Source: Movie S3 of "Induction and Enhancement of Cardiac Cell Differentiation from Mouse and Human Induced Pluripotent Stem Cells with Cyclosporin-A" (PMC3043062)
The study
The authors differentiate mouse and human induced pluripotent stem cells (iPSCs) towards heart muscle cells, test what cyclosporin-A does when added during differentiation, and examine the properties of the cells obtained. Human iPSCs (line 253G1 unless stated otherwise) are co-cultured with END-2 visceral endoderm-like cells.

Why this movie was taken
It is part of the functional description of human iPSC-derived cells from cyclosporin-A-treated cultures. A beating colony was cut out mechanically, gently dissociated with trypsin-EDTA, replated on a gelatin-coated dish and loaded with Fluo-8, a dye that fluoresces more brightly when cytoplasmic calcium rises. Single panel, pseudocolour, with an unnumbered colour bar at right running from dark blue (bottom) to red (top), presumably low to high signal; whether raw intensity or a ratio to baseline is shown is not stated. The camera acquired every 16 ms and four consecutive images were averaged, at room temperature. The caption says real time; the exact interval between movie frames is not stated, and there is no printed clock or scale bar.

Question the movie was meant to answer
Does the calcium signal in the colony change over time, and if so, how do its different parts compare?

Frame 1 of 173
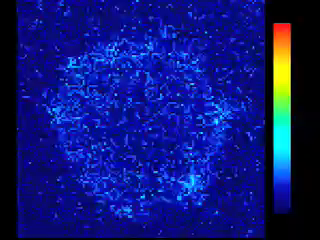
The colony is a small, roughly round cluster of human iPSC-derived cells cut from a beating area, so it probably contains many cardiomyocytes, perhaps mixed with non-muscle cells. In cardiomyocytes generally, an action potential opens L-type calcium channels; the entering calcium triggers further release through ryanodine receptors on the sarcoplasmic reticulum, to an extent that varies in immature cells, and calcium binding to troponin C starts contraction. SERCA and the sodium-calcium exchanger then clear the cytoplasm so the cell can relax. Gap junctions can carry the action potential from cell to cell, and immature cells often pace themselves. Fluo-8 reports the calcium step, so the movie can test whether the colony's regions rise and fall together, in sequence or independently.

At this moment the colony is probably at or near diastolic rest: Fluo-8 signal sits at the low end of the scale throughout, with the interior barely above the surrounding dish. The margin is slightly brighter in patches, most clearly at one spot on the lower edge. These could be cells with somewhat higher calcium, but uneven dye loading, thickness or slight movement at the edge would look similar, and pixel-level speckle is noise. One frame cannot show whether calcium is steady, rising or finishing a decline.

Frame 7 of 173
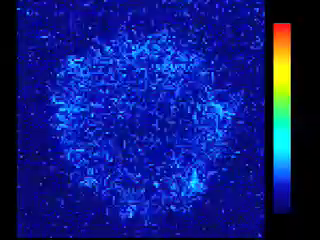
The colony is still close to diastolic rest, with no clear calcium transient: Fluo-8 stays in the lowest part of the scale everywhere. Averaged over the whole colony, however, it edges up over the last three frames, most in the final one, by a few per cent of the scale at most and by more than the frame-to-frame flicker. The gain is spread round the colony rather than confined to one margin. It could be a small diastolic rise in calcium before a beat, as known from some self-pacing cardiomyocytes, or the very foot of an action potential's calcium entry; slight movement of the colony is a weaker alternative.

The brighter patches at the lower edge and right flank keep their places throughout, so they are stable features of the colony rather than speckle. Since they do not spread into neighbouring cells, they are not behaving as the start of a propagating wave. Thicker cell layers, heavier dye loading or a higher resting calcium in those cells would all fit.

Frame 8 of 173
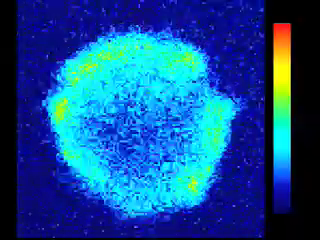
The colony has fired: between two consecutive frames, Fluo-8 jumps from near rest to the middle of the scale around the whole margin, with small peaks higher still. This is the upstroke of a calcium transient, probably set off by an action potential opening L-type channels, with some sarcoplasmic reticulum release added.

All sides of the rim rise within the same interval, with no front visible by eye. That fits electrical spread through gap junctions, which in cardiomyocyte sheets can cross a small cluster within tens of milliseconds (about 10 cm/s in paced human iPSC-derived monolayers, PMC7844414); calcium diffusing from cell to cell would be far slower. The lower and lower left rim stands lower than the upper rim, which could mean either a later start or a smaller transient there; the height of the peak is needed to tell.

The interior rises too, but less. Its cells could be firing later or include fewer cardiomyocytes, or dye may penetrate poorly there; later frames can test the delay. The lower right patch, bright at rest, is again among the strongest, consistent with thicker or better-loaded cells. The small gain just before this jump was probably the foot of the upstroke, perhaps on top of a slight diastolic rise; a large slow climb in calcium is excluded.

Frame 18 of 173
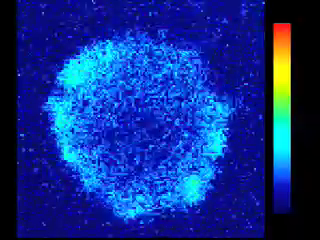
The colony has passed the peak of one calcium transient and is now well into relaxation. Fluo-8 climbs to its maximum about two or three frames after the upstroke, holds briefly, then falls more slowly than it rose. That asymmetry fits fast channel-driven entry and release followed by slower removal, probably by SERCA and the sodium-calcium exchanger.

With the peak known, the upstroke was not quite simultaneous. In its first frame the upper and upper right rim had covered about two thirds of its climb, the lower left flank and lower rim less than half, a lag of roughly a third to half a frame. That fits excitation reaching the lower left last, although a slower rise in those cells would look similar. The interior peaks with the rim and had covered as much of its climb as the upper rim, so delayed firing there is unlikely; fewer cardiomyocytes or poorer dye access remain possible.

The regions also recover differently. The upper right margin, nearly as bright as the upper left at the peak, has only about a tenth of its rise left, while the upper left keeps about a third and the left flank and lower right patch about a quarter. Their cells may clear calcium more slowly or have longer action potentials, though slight contraction movement could contribute. Rest is not yet fully restored.

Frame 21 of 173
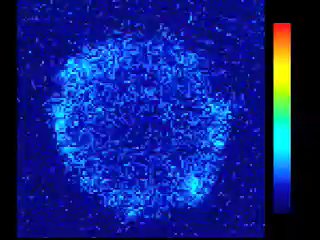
The colony keeps clearing calcium and is approaching diastolic rest, with no sign of a new beat. Fluo-8 falls steadily over these three frames in both the rim and the interior, as expected if SERCA and the sodium-calcium exchanger are still removing calcium after the channels have closed. The interior is now only slightly above the dish, while parts of the rim still have some way to go.

The regions are converging. The upper left margin, which lagged behind the upper right, loses much of its excess, whereas the upper right changes little because it had already come down. This favours slower recovery in the upper left cells over a fixed difference in dye or thickness, though whether from slower removal or a longer action potential remains open. The lower right patch also dims but stays the strongest, and since it was bright at rest, part of its remaining signal is probably baseline.

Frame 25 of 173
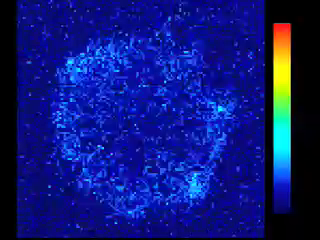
The colony is in the last, slow part of relaxation: its cells are still lowering cytoplasmic calcium, and no new beat has begun. Fluo-8 slips a little further over these four frames, and the interior is now barely above the dish, close to its state before the beat. A flattening tail is expected, since SERCA and the sodium-calcium exchanger generally work more slowly as calcium falls, and calcium leaving buffers, including the dye, can prolong it.

What remains is mostly at the rim. The left flank loses most of its excess, so its cells appear to be late recoverers rather than permanently brighter. The right flank and lower right patch change less; both were already bright at rest, so much of their signal is probably baseline. The upper left margin still keeps a modest excess and was not singled out at rest, which fits slow recovery there, although the difference is now near the flicker.

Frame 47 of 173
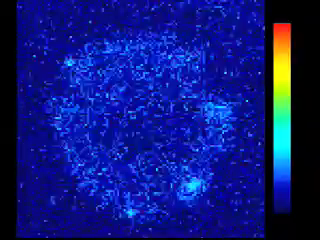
The colony has finished relaxing and now sits in diastole: its cells hold cytoplasmic calcium low, and no region fires alone. The broad excess in the upper left margin fades within the first few frames, supporting slow recovery there, and the rest of the rim then stays near the resting level seen before the beat. Any slight brightening of the upper margin and interior by the end is within the flicker, so it is not evidence of a diastolic calcium rise.

The lower right patch, the right flank and a small spot on the lower edge persist through this quiet period, confirming that much of their signal is baseline.

The pause already lasts about as long as the whole transient. During it, SERCA has probably refilled the sarcoplasmic reticulum and the channels have recovered, so the wait may reflect slow pacemaker depolarisation, with room temperature likely slowing the rhythm further. Membrane voltage is not measured here.

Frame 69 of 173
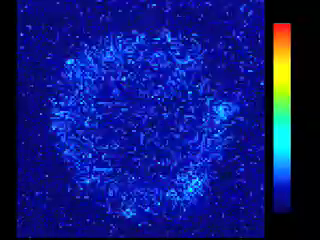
The colony remains in diastole, with no second beat and no region firing alone: Fluo-8 stays near its resting level, and by eye nothing changes but flicker. Averaged over the whole colony, though, it creeps up slowly towards the end, by roughly 2 to 3% of the first beat's height, while the dish does not follow. The gain is spread through the upper, middle and lower colony. A slow diastolic rise in cytoplasmic calcium would explain it. In some self-pacing cardiomyocytes, calcium released from the sarcoplasmic reticulum late in diastole drives inward sodium-calcium exchange current and speeds the approach to threshold; slow re-lengthening of the cells could instead shift the signal.

The pause is now clearly longer than the transient itself, so slow calcium removal is unlikely to be what delays the next beat. The wait more probably reflects a slow pacemaker, cooled by room temperature.

The silence is also informative about coupling. If several parts of the colony paced themselves independently, some would be expected to fire out of phase during such a long gap. None visibly does, which fits one shared rhythm carried through gap junctions, though a single beat so far cannot prove it. Small or very brief local calcium releases could be lost in the noise.

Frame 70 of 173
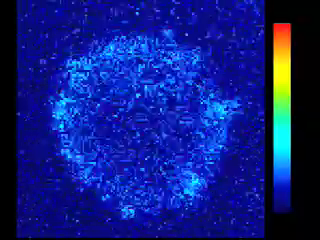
The colony appears to be starting its second beat: after the long diastole, Fluo-8 rises in one frame along the upper margin, both flanks and the upper interior. The gain is modest, well short of the first beat's jump to mid-scale. However, it appears in many regions at once and sharpens the whole colony against an unchanged dish, which random flicker would not readily do. Probably this frame catches the foot of the upstroke, as L-type channels open and release from the sarcoplasmic reticulum begins. A weaker beat is also possible, and the next frames should decide.

Even at this early stage, opposite sides of the rim brighten together, which supports one shared rhythm spread electrically, probably through gap junctions. No single starting site stands out. The lower right patch gains little so far, perhaps because it fires slightly later or because its high baseline hides a small rise.

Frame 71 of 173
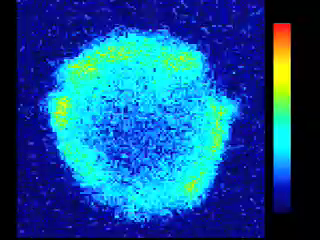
The colony is firing its second full beat: calcium surges in one frame to mid-scale around the entire rim, with higher peaks in the upper margin, both flanks and the lower right patch. This confirms the previous frame as the foot of the upstroke and rules out a weak beat, at least around the rim. The action potential probably began late in that frame's averaging window, so channel entry and sarcoplasmic reticulum release fall mostly in this one.

The lower right patch, which seemed to gain little, now rises with the rest, so any delay there is less than a frame. No front is visible by eye, but with the first beat's peak as a yardstick the upper and upper right margin has already covered about 70% of its climb and the lower left flank and lower rim only about half or less. The same order as in the first beat suggests that excitation again arrives last at the lower left. All sides still fire within a frame after a long shared silence, which strengthens the case for one rhythm spread electrically, probably through gap junctions.

The interior rises in the same frame but least at its centre, repeating the first beat's pattern. Poorer dye access or fewer cardiomyocytes still fit, and some central signal may be scattered light from the rim.

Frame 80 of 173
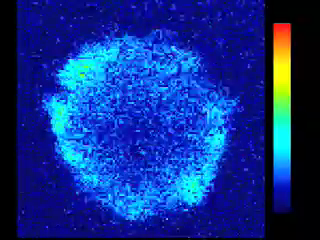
The colony completes the peak of its second calcium transient and moves well into relaxation, repeating the first beat's course: Fluo-8 peaks two to three frames after the upstroke, begins to fall almost at once, and takes longer to fall than it took to rise. The rim and interior peak and decline together, so the weak centre again looks like a difference in amplitude, not timing.

The left flank reaches the top of the scale, above the lower right patch that was brighter at rest. Its strong signal is therefore not just a high baseline; its cells probably have a larger calcium rise, or more responding cardiomyocytes lie there, although possible clipping hides the true peak.

Recovery differs by region in the same way as before. The upper right margin is nearly down to the interior's level, while the upper left, left flank and lower right patch stay raised. Repetition makes chance unlikely and suggests a lasting local property, such as slower calcium removal or longer action potentials, within one shared rhythm.

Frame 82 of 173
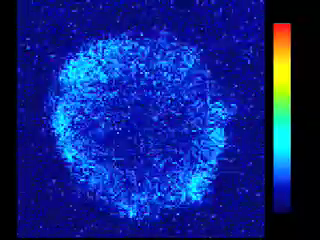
The colony keeps clearing calcium after its second beat, with no region firing again. Fluo-8 falls in each of these two frames, in the rim and interior alike, as expected if SERCA and the sodium-calcium exchanger are outpacing any remaining entry and release. About eleven frames after the main upstroke, the colony is at roughly the stage it had reached at that point in the first beat, so recovery time looks similar from beat to beat.

The centre is now barely above the dish while the rim is still raised. This need not mean that central cells clear calcium faster: a smaller rise sinks into the background sooner.

The upper left margin and left flank lose their highest signal but remain above the upper right, which had already come down. That again fits later recovery there rather than a fixed brightness difference. The lower right patch dims too yet stays among the strongest, partly because of its high baseline. Rest is not yet restored.

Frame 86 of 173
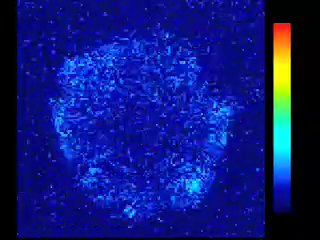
The colony is entering the slow end of its second relaxation: its cells are still removing calcium, and no region fires again. Fluo-8 falls through most of the rim over these four frames, and the centre is back at its resting level, low but still above the dish. About fifteen frames after the main upstroke, this is close to the stage the first transient had reached by then, so the balance between calcium entry, release and removal appears reproducible from beat to beat.

The upper left margin loses most of its excess and the left flank shrinks to a narrow raised strip, so their late recovery has now occurred in both beats. The lower right patch and the small lower-edge spot change less and stand out again, as they did in the first diastole, which fits a high baseline rather than continuing release. A faint patch inside the lower left rim varies only within the flicker, so it is not evidence of a local calcium release.

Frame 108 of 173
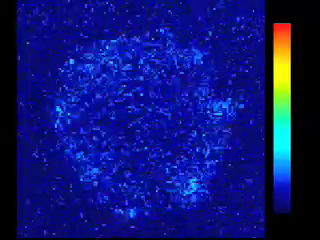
The colony has finished its second relaxation and is back in diastole, with no region firing alone. Most of the remaining Fluo-8 excess in the upper left margin and left flank fades within about the first ten frames. Later brightening and dimming there are only flicker. The slow tail therefore ends much as it did after the first beat, again fitting late recovery in those cells.

The colony returns to about the same resting level as before, with the lower right patch, part of the right flank and the lower-edge spot still standing out. Two beats have thus left no visible calcium build-up. In cardiomyocytes generally, this requires the sodium-calcium exchanger to export about as much calcium as enters per beat, while SERCA recaptures what the sarcoplasmic reticulum released.

The first two upstrokes were about 63 frames apart. If one regular pacemaker drives the colony, the next should come around frame 134; an earlier or regional beat would argue against that.

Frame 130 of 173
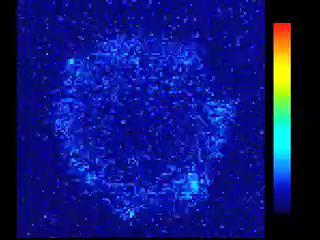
The colony stays in diastole, with no early third beat and no region firing alone. A transient like the first two remains visible for well over ten frames, so one is unlikely to have gone unnoticed here. Single frames show only flicker along the rim, but averaged over the colony Fluo-8 again drifts up over the second half of this stretch, by about 2% of a beat's height, as it did late in the first diastole. A repeat at the same stage makes chance unlikely. It fits a slow diastolic rise in calcium that could help depolarise pacemaker cells through the sodium-calcium exchanger, although slow re-lengthening of the cells is not excluded.

The lower right patch, right flank and lower-edge spot persist, and a small spot on the upper left margin also keeps its place, so it too is probably a local baseline feature rather than a calcium release.

About 59 frames have passed since the second main upstroke, close to the earlier interval of 63. The continued silence is compatible with one regular pacemaker, probably still depolarising slowly towards threshold, but only the timing of the next upstroke can test that regularity.

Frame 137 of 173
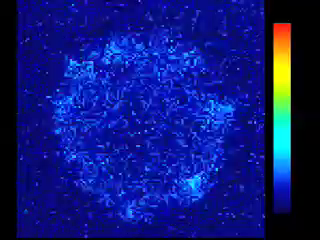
The colony is still in diastole but on the edge of its third beat: no region shows a clear calcium transient, and the resting spots at the lower right, right flank and lower edge keep their places. The slow diastolic drift continues, and in the last frame Fluo-8 steps up through the upper, middle and lower colony alike. The step is small, a few per cent of a beat at most, and weaker than the one before the second beat. Averaged over the colony it stands clear of the preceding flicker, so it is probably the first foot of an upstroke or the steep end of a diastolic calcium rise.

The beat projected for about frame 134 is late: 66 frames have now passed since the second main upstroke, against 63 between the first two. The rhythm is therefore not strictly fixed. A delay this small is still compatible with a single pacemaker, because spontaneously beating cardiomyocytes commonly vary slightly from cycle to cycle, probably through small differences in how fast the membrane depolarises to threshold.

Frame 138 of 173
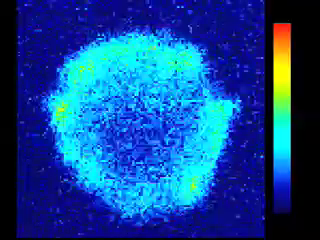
The colony fires its third beat: in one frame, Fluo-8 rises from near rest to mid-scale around the whole rim, with higher peaks in the upper left, upper right, left flank and lower right patch. L-type channel entry with sarcoplasmic reticulum release is again the likely source.

The main upstroke comes 67 frames after the second, against 63 before. One pacemaker varying by about 6% would explain this. More telling for coupling, the whole rim shifts together to the later time, as expected if it shares one rhythm, probably through gap junctions; independently pacing regions would tend to drift apart. Within this frame the earlier order returns: judged against its previous peaks, the upper and upper right margin has covered nearly 60% of its climb, the lower left flank and lower rim only about 35 to 45%. Three repeats point to a fixed activation order, from the upper margin towards the lower left, or to a lastingly slower rise at the lower left.

The centre again rises least but in the same frame, so its weak signal is a repeatable difference in amplitude, from fewer cardiomyocytes or poorer dye access.

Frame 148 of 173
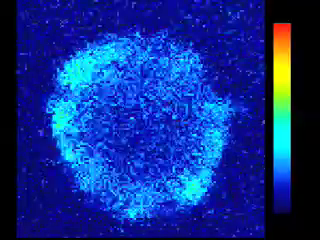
The colony peaks in its third calcium transient and moves well into relaxation, repeating the earlier course. Fluo-8 reaches its maximum two to three frames after the upstroke, is falling by five frames after it, and needs longer to come down than it took to rise. The rim and interior again peak together, with the centre weakest.

The left flank once more reaches the top of the scale, so the slightly longer wait before this beat has not visibly changed the transient's size. Probably the sarcoplasmic reticulum was already refilled well before firing, although clipping could hide a small difference.

The upper left and upper right margins are both strong at the peak but separate during the fall: the upper right is now nearly level with the interior, while the upper left, left flank and lower right patch stay raised. Scaled to its own rise, the upper left still keeps about a third and the upper right about a sixth, so its slightly higher peak does not explain the lag. Three beats with this pattern point to a lasting local difference in calcium removal or action potential length.

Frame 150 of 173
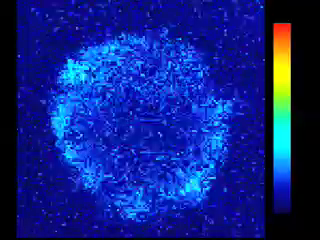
The colony keeps clearing calcium after its third beat, with no region firing again. Fluo-8 falls in each of these two frames in the rim and interior alike, and the centre is now barely above the dish. Twelve frames after the main upstroke, this is close to the stage reached after the first two beats. The slightly longer wait before this beat has therefore not visibly changed recovery, which probably still reflects SERCA and sodium-calcium exchange.

The upper left margin loses much of its excess and narrows to a compact spot. The spot lies beside, not on, the small baseline feature that persisted there in the last diastole, so it probably marks the latest-recovering cells. The left flank thins to a strip, and the lower right patch dims to a small core.

A patch at the lower left rim stands out as its neighbours fade, as one did faintly after the second beat. It is not rising, so it may recover slightly later, though noise could produce this.

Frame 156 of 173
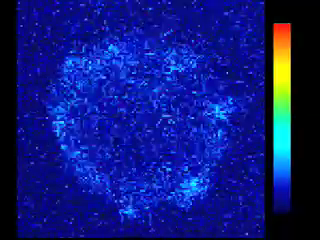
The colony is finishing its third relaxation and has nearly returned to diastolic rest, with no region firing again. Fluo-8 falls mostly in the first three frames and then changes little beyond flicker, leaving the interior barely above the dish. The flattening again fits calcium removal slowing as little excess remains. Eighteen frames after the main upstroke, the colony is about as close to rest as after the earlier beats, so a third cycle also shows no visible calcium build-up.

The upper left margin loses its compact bright spot, and the left flank keeps only a thin, faint strip. The fading confirms that the spot was late recovery. The lower left patch also fades into the rim, which gives no support to a separate calcium release.

The lower right patch, right flank and lower-edge spot remain, as in both earlier diastoles, fitting a high baseline from dye, thickness or resting calcium.

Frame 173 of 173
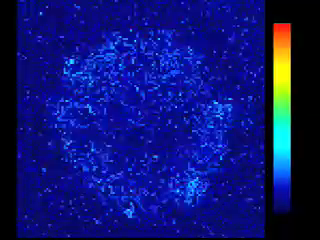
The colony completes its third relaxation and ends the movie in diastole, with no region firing alone. The last clear Fluo-8 excess in the upper left margin and left flank fades within about six to nine frames, and the colony average then slips slightly further to its lowest level at the end. The lower right patch, right flank and lower-edge spot persist, so resting calcium again shows no visible build-up. Only 35 frames have passed since the third upstroke, so a fourth beat was not yet due, nor would the slow late-diastolic drift seen before the earlier beats be expected yet.

Overall, calcium rises and falls in three whole-colony transients, 63 and 67 frames apart. All responding regions start within about a frame, which fits one rhythm spread electrically, probably through gap junctions. Inside that frame the upper margin leads and the lower left rim trails in every beat. Regions also differ repeatably in amplitude, weakest at the centre, and in recovery, later in the upper left and left flank than in the upper right. The movie cannot prove where the pacemaker lies, separate channel entry from sarcoplasmic reticulum release, or, without an untreated colony, show any effect of cyclosporin-A.

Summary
The colony works as an excitable tissue. Its cells probably share an action potential through gap junctions, and each one is followed by a brief rise in cytoplasmic calcium. Fluo-8 shows three such transients, with main upstrokes at frames 8, 71 and 138, 63 and 67 frames apart. If each frame is one four-image average (64 ms, not confirmed), the cycle is about 4 seconds, slow as expected at room temperature.

Each time, calcium climbs within a frame or two around the whole rim, peaks two to three frames after the main upstroke, and falls over roughly 15 to 25 frames, with a faint tail. The rise probably combines L-type channel entry with sarcoplasmic reticulum release, and the fall SERCA uptake with sodium-calcium exchange. Between beats, in frames 25–69, 86–130 and 156–173, the colony returns to a similar low level without visible calcium build-up from beat to beat. No region visibly fires alone.

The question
Yes, calcium changes over time: the colony goes through three transients separated by long rests. Its responding parts rise together, within about a frame (frames 8, 70–71 and 137–138), with no front visible by eye. Within that frame there is a repeated order: the upper and upper right margin has covered about 57–72% of its climb, the lower left flank and lower rim about 34–53%, a lag of 0.3 to 0.55 frame. The parts also differ in amplitude, weakest at the centre, and in recovery: the upper left margin and left flank stay raised after the upper right has fallen (frames 18, 80 and 148).

The movie answers clearly that calcium oscillates and that the regions share one rhythm. It answers only partly how they compare, because the delays are shorter than a frame and the scale is uncalibrated. It does not show voltage, gap-junction dependence or any effect of cyclosporin-A.

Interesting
Late recovery repeats in the same rim regions after all three beats. Ten frames after the upstroke the upper left keeps 26–33% of its own rise and the upper right 11–17%, so a higher peak is not the cause. Those cells may remove calcium more slowly or have longer action potentials. Confidence in the pattern is high, in the cause low. Imaging voltage and calcium together, before and after SERCA inhibition, would help separate these.

The upper margin leads and the lower left trails in every beat. Excitation may start at or near the upper margin and cross the colony in perhaps 20–35 ms, if a frame is 64 ms. A slower rise in the lower left cells would look similar, and a small contraction shift may exaggerate it at the edge. I am fairly confident of the order, less of its meaning. Imaging at the camera's full 16 ms, or a voltage dye, would test it.

Averaged over the colony, Fluo-8 creeps up by about 2–3% of a beat's height late in both full diastoles, and again rises slightly before the first beat. This could be diastolic calcium that helps pacing through the sodium-calcium exchanger. In other human iPSC-derived cardiomyocytes, ryanodine slows the spontaneous transients (PMC3069979), so the sarcoplasmic reticulum can contribute to rhythm. The drift is real in the signal, but slow re-lengthening of the cells could also cause it. Faster imaging with contraction blocked, then ryanodine or ivabradine, would test it.

The centre peaks with the rim but weakly. It may contain fewer cardiomyocytes or less dye, and some central signal may be scattered light. Confocal calcium imaging, then troponin T staining of the same colony, would test this.

